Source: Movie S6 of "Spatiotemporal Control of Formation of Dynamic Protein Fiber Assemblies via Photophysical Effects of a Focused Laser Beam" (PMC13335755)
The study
The authors focus a continuous near-infrared laser (1064 nm) on an air/solution interface of purified protein solutions and test what its optical forces and local heating do to tubulin, the subunit of microtubules. There are no cells; the tubulin is from pig brain.

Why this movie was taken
It belongs to the basic experiments without kinesin or ATP. The sample is 0.2 µM tubulin (a small fraction Alexa 488-labelled) in water-based buffer with GTP, below the reported critical concentration for microtubule growth (about 15 µM at 20 °C). The laser (1.0 W) is focused on the top surface of a droplet. It is on from t = 0 to t = 300 s. Single greyscale panel, crossed Nicols (crossed polarisers): optically anisotropic material can change in brightness with its orientation; this is not fluorescence. The printed clock, apparently min:s, runs from -01:00 to 07:00. Fine stripes can be imaging noise. Scale not stated. The identification rests on the file caption and clock; the file number differs, so it is not fully certain.

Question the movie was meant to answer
Does optical anisotropy in the solution change before, during and after laser irradiation, and if so where and in what pattern?

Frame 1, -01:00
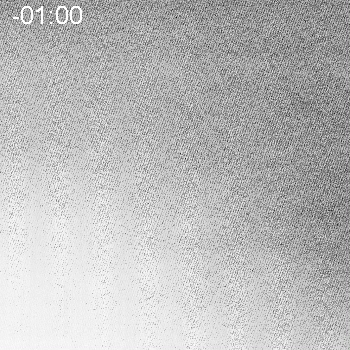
The sample is a droplet of purified pig-brain tubulin, the αβ-heterodimer that binds GTP and, above a critical concentration, joins end to end and side by side into microtubules. At 0.2 µM it is roughly 75-fold below the reported threshold of about 15 µM at 20 °C, so any spontaneous nucleus should lose subunits faster than it gains them, and dimers, perhaps with a few short oligomers, should dominate. Freely tumbling dimers point in all directions and leave polarised light essentially unchanged. Aligned microtubules or other ordered protein, in contrast, can be birefringent and alter the light passing crossed polarisers.

The experiment asks whether a laser focused at the air/solution surface can overcome this dilution. Optical forces could gather or orient tubulin, while heating could favour assembly, drive flows, or denature protein; adsorption at the interface might also concentrate it.

One minute before irradiation, the solution shows no filament, bundle, aggregate or localised anisotropic patch. This fits dispersed, randomly oriented tubulin, although single microtubules or sparse oligomers could go undetected in such noise. The broad brightness gradient and regular stripes probably come from uneven background and the camera rather than ordered protein, so later changes must be judged against them.

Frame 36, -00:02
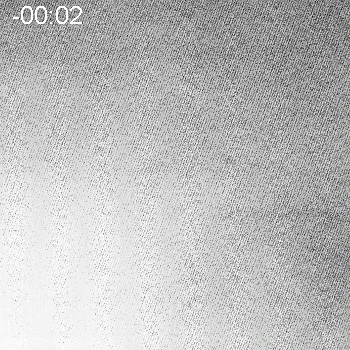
Tubulin stays without detectable order right up to irradiation. Over these 58 seconds no filament, bundle or localised anisotropic patch appears and persists in the solution. The fine oblique stripes come and go and change direction across the whole field between moments, as camera noise would and growing microtubules would not, so they carry no information about the protein.

This is what subcritical tubulin should do: GTP is present, but at 0.2 µM any small oligomer probably falls apart before it becomes a stable nucleus. Some dimers may already be adsorbing at the air/solution surface. A thin layer with no preferred in-plane direction, seen face-on, would give almost no signal between crossed polarisers, so the baseline cannot exclude such a film. It does show that waiting at the interface for about a minute produces no visible aligned material, so a lasting, localised change after laser onset would stand out from this baseline.

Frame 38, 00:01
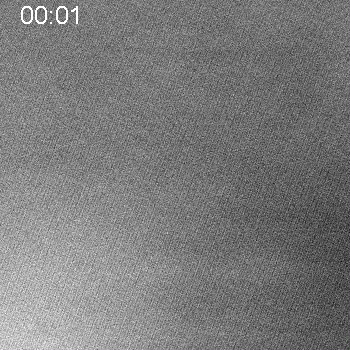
Tubulin shows no resolvable order in the first second of irradiation: no filament, bundle, bright spot or ring stands out from the noise. The whole field dims abruptly between -00:02 and 00:01 and the broad bands vanish. Such a uniform step is too fast and widespread for polymer growth from 0.2 µM dimers, and more likely reflects a change in illumination, exposure or display scaling, or the laser's effect on the optical path through the heated droplet surface. A rapid tubulin contribution cannot be excluded, but nothing here requires one.

Heating near a focus in water usually builds up quickly, so warming and surface-tension-driven flow may already have begun. Gathering protein should take longer: the optical force on one 8 nm dimer is probably far weaker than thermal motion, so accumulation would rely on flow, interfacial adsorption or larger oligomers. Later frames should be compared with this new, darker level rather than the earlier baseline.

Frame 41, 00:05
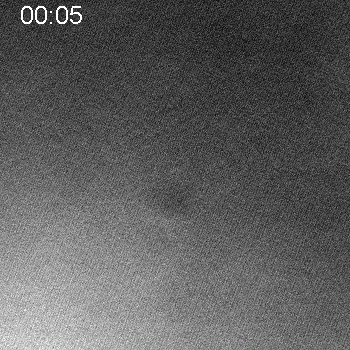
The solution around one small central region is starting to respond, with the first localised optical change within five seconds of laser onset. A patch barely distinguishable at 00:03 is clearer at 00:05, darker than its surroundings and bordered by a faintly brighter zone on one side. It probably marks the laser focus, though the focus is not indicated.

Tubulin gathering and partly aligning at the heated surface is one possible cause. Between perfectly crossed polarisers ordered protein could only add light, so a dark patch would require it to offset residual background light. Warming also lowers tubulin's critical concentration, since its assembly is entropy-driven, but growth would probably still need strong local enrichment by flow or adsorption. A thermal lens or dimpled surface could produce a similar paired dark and bright pattern without any polymer. No filament is resolved, and the further, uneven dimming away from the patch probably remains optical.

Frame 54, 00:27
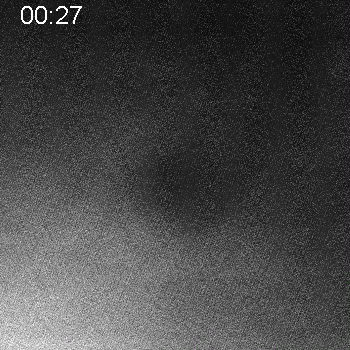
The heated surface region keeps responding, as the central patch persists and widens throughout this interval. It becomes a compact, roughly round dark area by 00:08 and reaches about twice that width by 00:27, staying near the same centre, which strengthens the case for a laser-driven response. The abrupt contrast change and vertical bands at 00:27 are probably imaging effects, so the extra darkness there is not a reliable measure of protein.

Heating close to a focus normally settles within seconds, so a fixed thermal lens alone fits this slow spread less well. Tubulin brought to the interface by convection and adsorbing as a growing film is plausible, but gradual droplet warming, evaporation or surface deformation could widen the area without any protein. No filament, lasting bright ring or quadrant pattern shows organised alignment, and the faint bright border seen earlier has not developed into one. Ordered microtubules are therefore not demonstrated; whether the patch outlasts the laser should help separate deposited material from heating.

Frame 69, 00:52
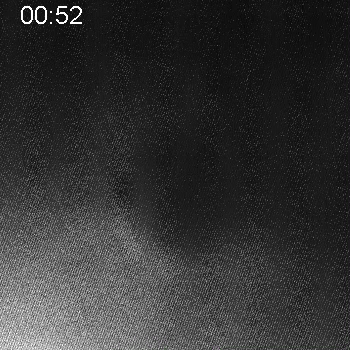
Around the heated spot the response now has a definite edge: from about 00:32 a faint bright arc emerges along one side of the dark area and is clearest at 00:42–00:47. It is still visible at 00:52 despite the abrupt contrast change, while the dark area widens modestly and the arc shifts slightly outward with its border. The earlier note that no bright border had developed therefore needs updating, although this is only a partial arc.

Tubulin carried by flow may be accumulating at the rim and aligning radially or along it, probably as adsorbed film or oligomers. Such a ring between crossed polarisers should brighten in four sectors. Residual background light could make adjacent sectors opposite in contrast, but opposite sectors should match, and no matching arc is evident, perhaps hidden in the dimmer side. Light refracted by a slowly deforming surface, with uneven illumination, could also give a one-sided edge. No filaments are resolved, so microtubule assembly remains undemonstrated.

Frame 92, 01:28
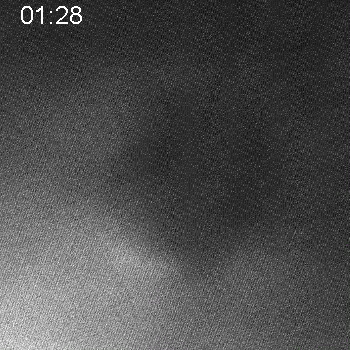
The rim around the heated spot now varies in sectors, the first hint here of the pattern expected if tubulin is collecting in a centred orientation. A second, fainter bright lobe, separated from the first arc by a dark notch, can be traced from about 00:57 and is clear by 01:11. A third, broad and faint, lies on the far side of the first arc beyond a dark arm; it is traceable from about 01:06 and distinct by 01:28, so the once rounded dark area looks angular. The first arc stays near its earlier position but is longer and broader. Abrupt shifts in overall contrast make its brightness unreliable, but the lobed shape recurs throughout.

Protein aligned radially or along a rim would go dark where its axis matches either polariser, giving four bright sectors. Three are suggested, roughly a right angle apart, with no clear fourth, so the earlier objection that no matching arc existed is weakened, not removed. Slowly growing adsorbed film or oligomers fits; strain or refraction at a deforming surface could imitate it. No filaments are resolved, so microtubules remain unproven.

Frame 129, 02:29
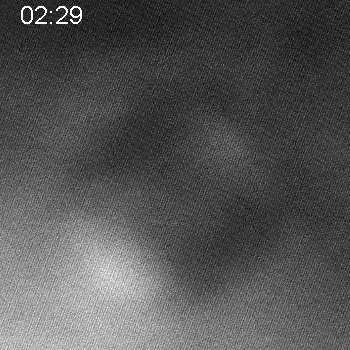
Around the heated spot, the solution or its surface now has a centred, two-axis optical order, the strongest sign so far that tubulin is accumulating and aligning. By 02:00 a bright lobe appears opposite the first one, and it persists and broadens to 02:29. Two dark lobes sharpen on the crossing axis, leaving an intermediate centre, while the first bright lobe enlarges and shifts outward. The two faint lobes seen earlier remain, but now lie outside the dark lobes, so on that axis the solution is dark near the focus and brighter farther out.

In the inner zone opposite sectors now match and neighbours contrast, as expected if radially or tangentially oriented protein adds to residual background light in one pair and cancels it in the other. Where the protein signal outweighs that background, even the cancelling pair should turn bright, which could explain the faint outer lobes. Radial and tangential order cannot be told apart here.

Growth over minutes fits flow feeding a surface film of oligomers or partly denatured tubulin, spreading outward. Microtubules would need large local enrichment, and no filaments are resolved. A slowly deforming, curved surface could also produce fourfold contrast.

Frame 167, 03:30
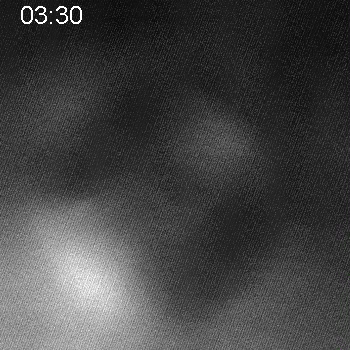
The heated surface keeps its centred order and extends it outward, as expected if flow is still feeding tubulin into an oriented film more than three minutes into irradiation. Both bright lobes and both dark lobes persist on the same axes. This fits radial or tangential order, whose sectors are set by the polarisers, better than drifting clumps. The stronger bright lobe lengthens across the radius, like part of a ring, and its peak moves gradually outward. The opposite lobe broadens and rounds but hardly moves, so growth is lopsided, perhaps because of uneven flow, surface tilt or background light.

Probably tubulin adsorbs, sticks together through heating or crowding, and is oriented by flow or film strain; the lobes cannot distinguish this from microtubule growth, and no filaments are resolved. Continued spreading argues against a heating pattern that settled early, but evaporation or slow surface deformation could still contribute. Whether the order survives laser shut-off at 05:00 remains the key test.

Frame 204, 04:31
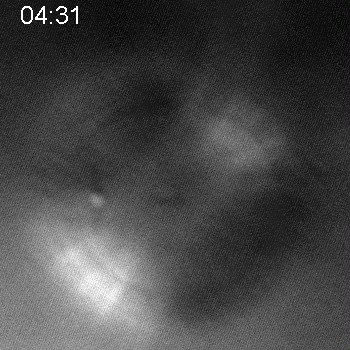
Tubulin at the heated surface now appears to form a textured, solid-like film, the best evidence so far for material rather than optics alone. Until 04:12 the fourfold order simply spreads: the weaker bright lobe, which earlier hardly moved, shifts outward, and one dark lobe enlarges. By 04:22 both bright lobes contain coarse bands and creases, many running around the centre, and a compact speck lies at the edge of the stronger lobe. Detail sharpens in several places at once, so refocusing, or the surface moving into focus, probably revealed existing structure rather than sudden assembly.

The bands and speck keep nearly the same positions to 04:31, fitting a cohesive film better than freely flowing protein. Circumferential bands could be aligned bundles, but wrinkles or layers of heat-aggregated tubulin fit too, and band direction need not match molecular orientation. The speck could be an aggregate or a contaminant. Individual microtubules remain unresolved, and a smoothly curved surface alone now explains less.

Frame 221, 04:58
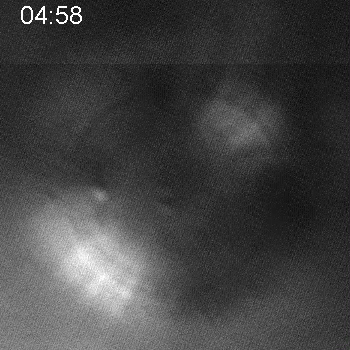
Tubulin's film-like order persists to two seconds before the scheduled shut-off, with little further spread, so this interval mostly adds internal structure. By 04:41 the weaker bright lobe contains a short, straight streak pointing roughly toward the centre, which stays recognisable through 04:53 and softens by 04:58. The stronger lobe shows bands around the centre crossed by radial creases, and a fine curved line runs through the dimmer side between lobes. The earlier emphasis on circumferential bands was therefore too narrow.

Crossing directions fit a cohesive sheet of adsorbed or heat-aggregated tubulin, wrinkled by flow or strain, at least as well as one set of aligned microtubule bundles. The speck and nearby texture persist, but small shifts, unequal between features, suggest that the film is drifting or deforming slightly. Varying sharpness probably reflects focus. The 04:58 image dims below a sharp edge that crosses the whole field while the part above it is unchanged; images follow about 2.4 seconds apart, so this probably marks the laser switching off while the image was still being recorded, and shows neither assembly nor loss. No individual microtubules are resolved, and survival without heating remains untested.

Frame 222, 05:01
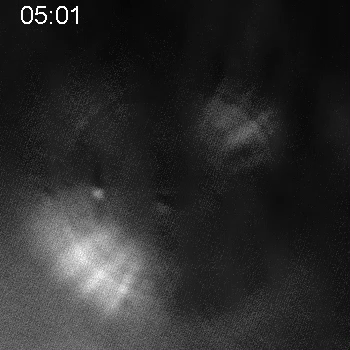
The film-like order survives the first second after the scheduled shut-off, as expected if tubulin has become a cohesive deposit rather than being held together only by the beam. Both bright lobes keep their axes and approximate extents, and the speck remains at the edge of the stronger lobe. The dark lobes do not keep their contrast: as the whole field darkens by about a third, they merge with the centre. If they were dark because oriented protein cancelled residual background light, losing that light would do this without any protein moving. A steep temperature gradient near the focus should largely fade within about a second, so a thermal lens alone now explains the bright lobes less well; residual droplet warmth and a deformed surface could last longer.

The streak in the weaker lobe and the radial creases across the stronger one look crisper, and radial texture now outweighs the circumferential bands. Since the streak was distinct before 04:58, this is probably refocusing, perhaps helped by the surface relaxing or flow stopping, rather than new assembly. The overall darkening cannot be read as protein loss.

One second is too short to separate aggregated tubulin from microtubules: even polymer shrinking in this dilute solution would need longer to disappear.

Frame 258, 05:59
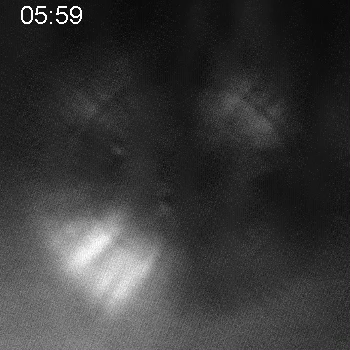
The tubulin deposit outlasts the laser by a minute: both bright lobes keep their axes, so continued irradiation is not needed to hold the order. The dark lobes stay merged with the centre, while the faint outer patch on the axis of one of them, crossed by a fine line, stands out more from about 05:27. With a trace of light in the fourth sector, this resembles the unequal four sectors expected of radial or tangential order. A thermal lens is strongly disfavoured. Durability does not tell aggregate from polymer: crosses made by radially aligned microtubules in far more concentrated tubulin were gone only after a 5-minute chill on ice (PMC7147791), and here the droplet is uncooled and tubulin may be enriched.

The film is not static. The stronger lobe's texture is mainly radial from the first seconds after shut-off and narrows to a dominant radial streak by 05:40, while the weaker lobe keeps its radial streak until about 05:30, then loses it and shows mainly circumferential bands. Wrinkles relaxing or buckling after flow and heating stop could do this, with refocusing contributing.

The speck dims and moves around the centre into the dark sector while a fainter central speck hardly shifts. Its earlier use as evidence for one cohesive sheet is therefore weakened: the film deforms, or the speck is loose.

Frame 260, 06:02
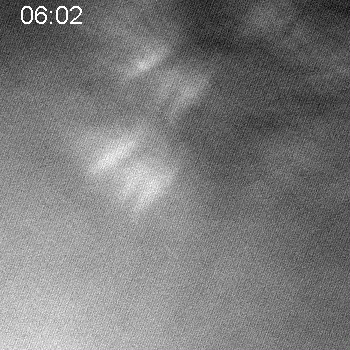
The tubulin deposit most likely moves as one coherent piece over these three seconds, rather than splitting or regrowing. By 06:02 the stronger lobe has shifted a long way, about the distance from the old focus to the lobe itself, with its streak and neighbouring patch at nearly unchanged size, orientation and spacing. A faint patch consistent with the weaker lobe appears displaced by a similar amount. So fast, rigid a shift is probably the sample stage moving, though the film drifting as a raft on the droplet surface cannot be excluded.

A second, fainter copy of the stronger lobe lies farther along the same path, probably because the camera averaged two positions, so it is not a new tubulin assembly.

The field also becomes about twice as bright as the deposit moves off, so the darkness around the lobes belonged at least partly to that region or to the imaging settings, and brightness before and after cannot be compared. The broad background gradient keeps its direction while the texture moves, which supports structure carried by the sample rather than a fixed imaging pattern. The lobes' persistence still fits aggregated or bundled tubulin, but they have not rotated, so molecular alignment remains untested. The fainter bands now in the darker area may be more deposit or further ghost images.

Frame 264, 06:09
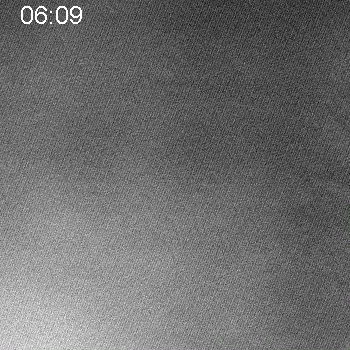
The tubulin deposit leaves the field of view rather than dissolving. At 06:04 only a bright fragment remains at the field's edge, in line with the path set by the two copies at 06:02, and by 06:07 it is gone. That supports the earlier reading of a blurred, moving sample. Disassembly would more likely have faded the lobes in place, over longer than two seconds. Stage movement is the likely cause, although drift of the film cannot be excluded.

The newly exposed region shows no lobes, creases or streaks, so the strong order seems confined to the neighbourhood of the laser spot. If this is still the droplet surface and in focus, it acts as a rough internal control: tubulin adsorbing away from the beam makes no visibly ordered film, so heating, flow or optical forces were probably needed. Sparse microtubules or an unaligned film would remain undetected. The broad gradient stays in place, confirming that it is mostly background light. The deposit's stability can no longer be followed here.

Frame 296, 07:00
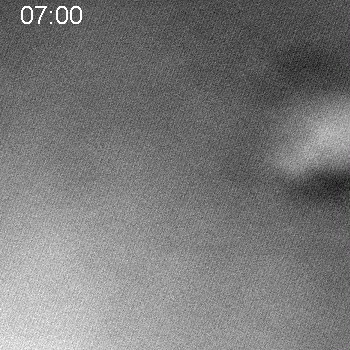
Ordered, probably tubulin-rich material returns to view, and a compact piece of it is still present two minutes after shut-off. A faint textured patch hovers at one edge from about 06:14 to 06:24. At 06:26 a bright lobe flanked by two dark areas comes in, lies much farther in by 06:33, then drifts steadily back for 27 seconds until partly outside the field at 07:00. It looks stretched at 06:31, probably because it was moving while the image was recorded.

From 06:33 the lobe keeps its tapered shape and orientation, so it travels as a cohesive piece. The quick entry fits stage movement; the slow return could be that or a film floating on the droplet surface. The stationary background gradient again shows that the structure belongs to the sample.

Only one bright lobe is visible, so this may be part of the original deposit, a reshaped version or another fragment, seen at a different focus. In a companion fluorescence recording with the same clock, though not confirmed to share conditions, the labelled disc also gives way by 06:24 to a much smaller, dimmer spot, through refocusing or loss of its outer part. Survival to 07:00 is therefore shown for a piece, not the whole film, and cannot decide between aggregate and microtubules. The empty field at 06:09 is a weaker control than I suggested.

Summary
Tubulin dimers at 0.2 µM are too dilute for spontaneous microtubule growth, and from -01:00 to -00:02 the solution showed no detectable order. After laser onset, the solution or its surface responded locally: a dark patch at 00:03–00:05 widened by 00:27, gained a one-sided bright rim by 00:52 and became a centred pattern of two bright and two dark lobes by 02:00–02:29, with fainter bright patches outside the dark lobes. This pattern spread outward past 03:30. Creases and streaks appeared from 04:22, partly through refocusing. The bright lobes outlasted the scheduled shut-off at 05:00, while the dark lobes merged with the darkened centre at 05:01; creases became mainly radial in the stronger lobe at once and rearranged further by 05:40. At 06:02–06:07 the pattern shifted out of view, probably by stage movement, and one lobed piece was visible from 06:26 to 07:00.

The likeliest explanation is that heating-driven flow carried tubulin to the focus at the surface, where it gathered, stuck together and became oriented. Optical forces may have helped, especially once larger assemblies formed. A companion fluorescence recording with the same clock, not confirmed to share conditions, supports gathering: labelled protein appears at the focus by about 00:11 and grows into a disc with a dimmer centre that persists to 05:59. Persistence fits aggregated or denatured tubulin, microtubule bundles, or both. No filament was resolved here, and this movie does not test protein identity.

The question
Partly. The optical signal clearly changes: no local pattern is present before irradiation (-01:00, -00:02), a dark patch and then a fourfold pattern develop around the presumed focus during it (00:05 to 03:30), and the bright lobes persist afterwards (05:01, 05:59). Matching opposite lobes fit radial or tangential alignment superimposed on residual background light, as does the loss of contrast in the dark pair when that background fell at shut-off. Survival argues against a purely thermal lens.

The movie does not prove that anisotropic tubulin causes the contrast. The polarisers were not rotated, surface deformation could contribute, and no protein-free control is shown here. Brightness jumps near 00:01, 05:00 and 06:02 prevent quantitative comparison, and movement after 06:02 limits tracking to 07:00, where one lobe remains partly visible.

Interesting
First, order spreads for minutes, although heating near a focus should settle within seconds. This could reflect supply-limited gathering from flow; moderate confidence, since the companion fluorescent disc also keeps growing for minutes. Tracer beads, a tubulin concentration series and tubulin-free buffer would test it, with Alexa 488 fluorescence and crossed polarisers recorded on the same droplet.

Second, at shut-off the stronger lobe's crossed texture becomes mainly radial by 05:01 and sharpens to a streak by 05:40, while the weaker lobe keeps a radial streak until about 05:30 and then shifts toward circumferential bands. A companion transmission recording also shows radial ridges around a disc. Radial bundles or a soft film wrinkling as heat and flow cease could do this; low to moderate confidence, because focus changed. Focal stacks and interface rheology could separate these, and rotating the polarisers would show whether molecular axes follow the creases.

Third, the order survives at least a minute without the laser, and a compact piece is visible at two minutes; moderate confidence for durability, low for identity. Radially aligned microtubules in a concentrated tubulin droplet also give crosses, which were gone after 5 minutes on ice (PMC7147791), so a minute without cooling is not a test. Cooling or calcium should dissolve labile microtubules but probably spare denatured aggregates; electron microscopy of the recovered film would look for protofilaments.

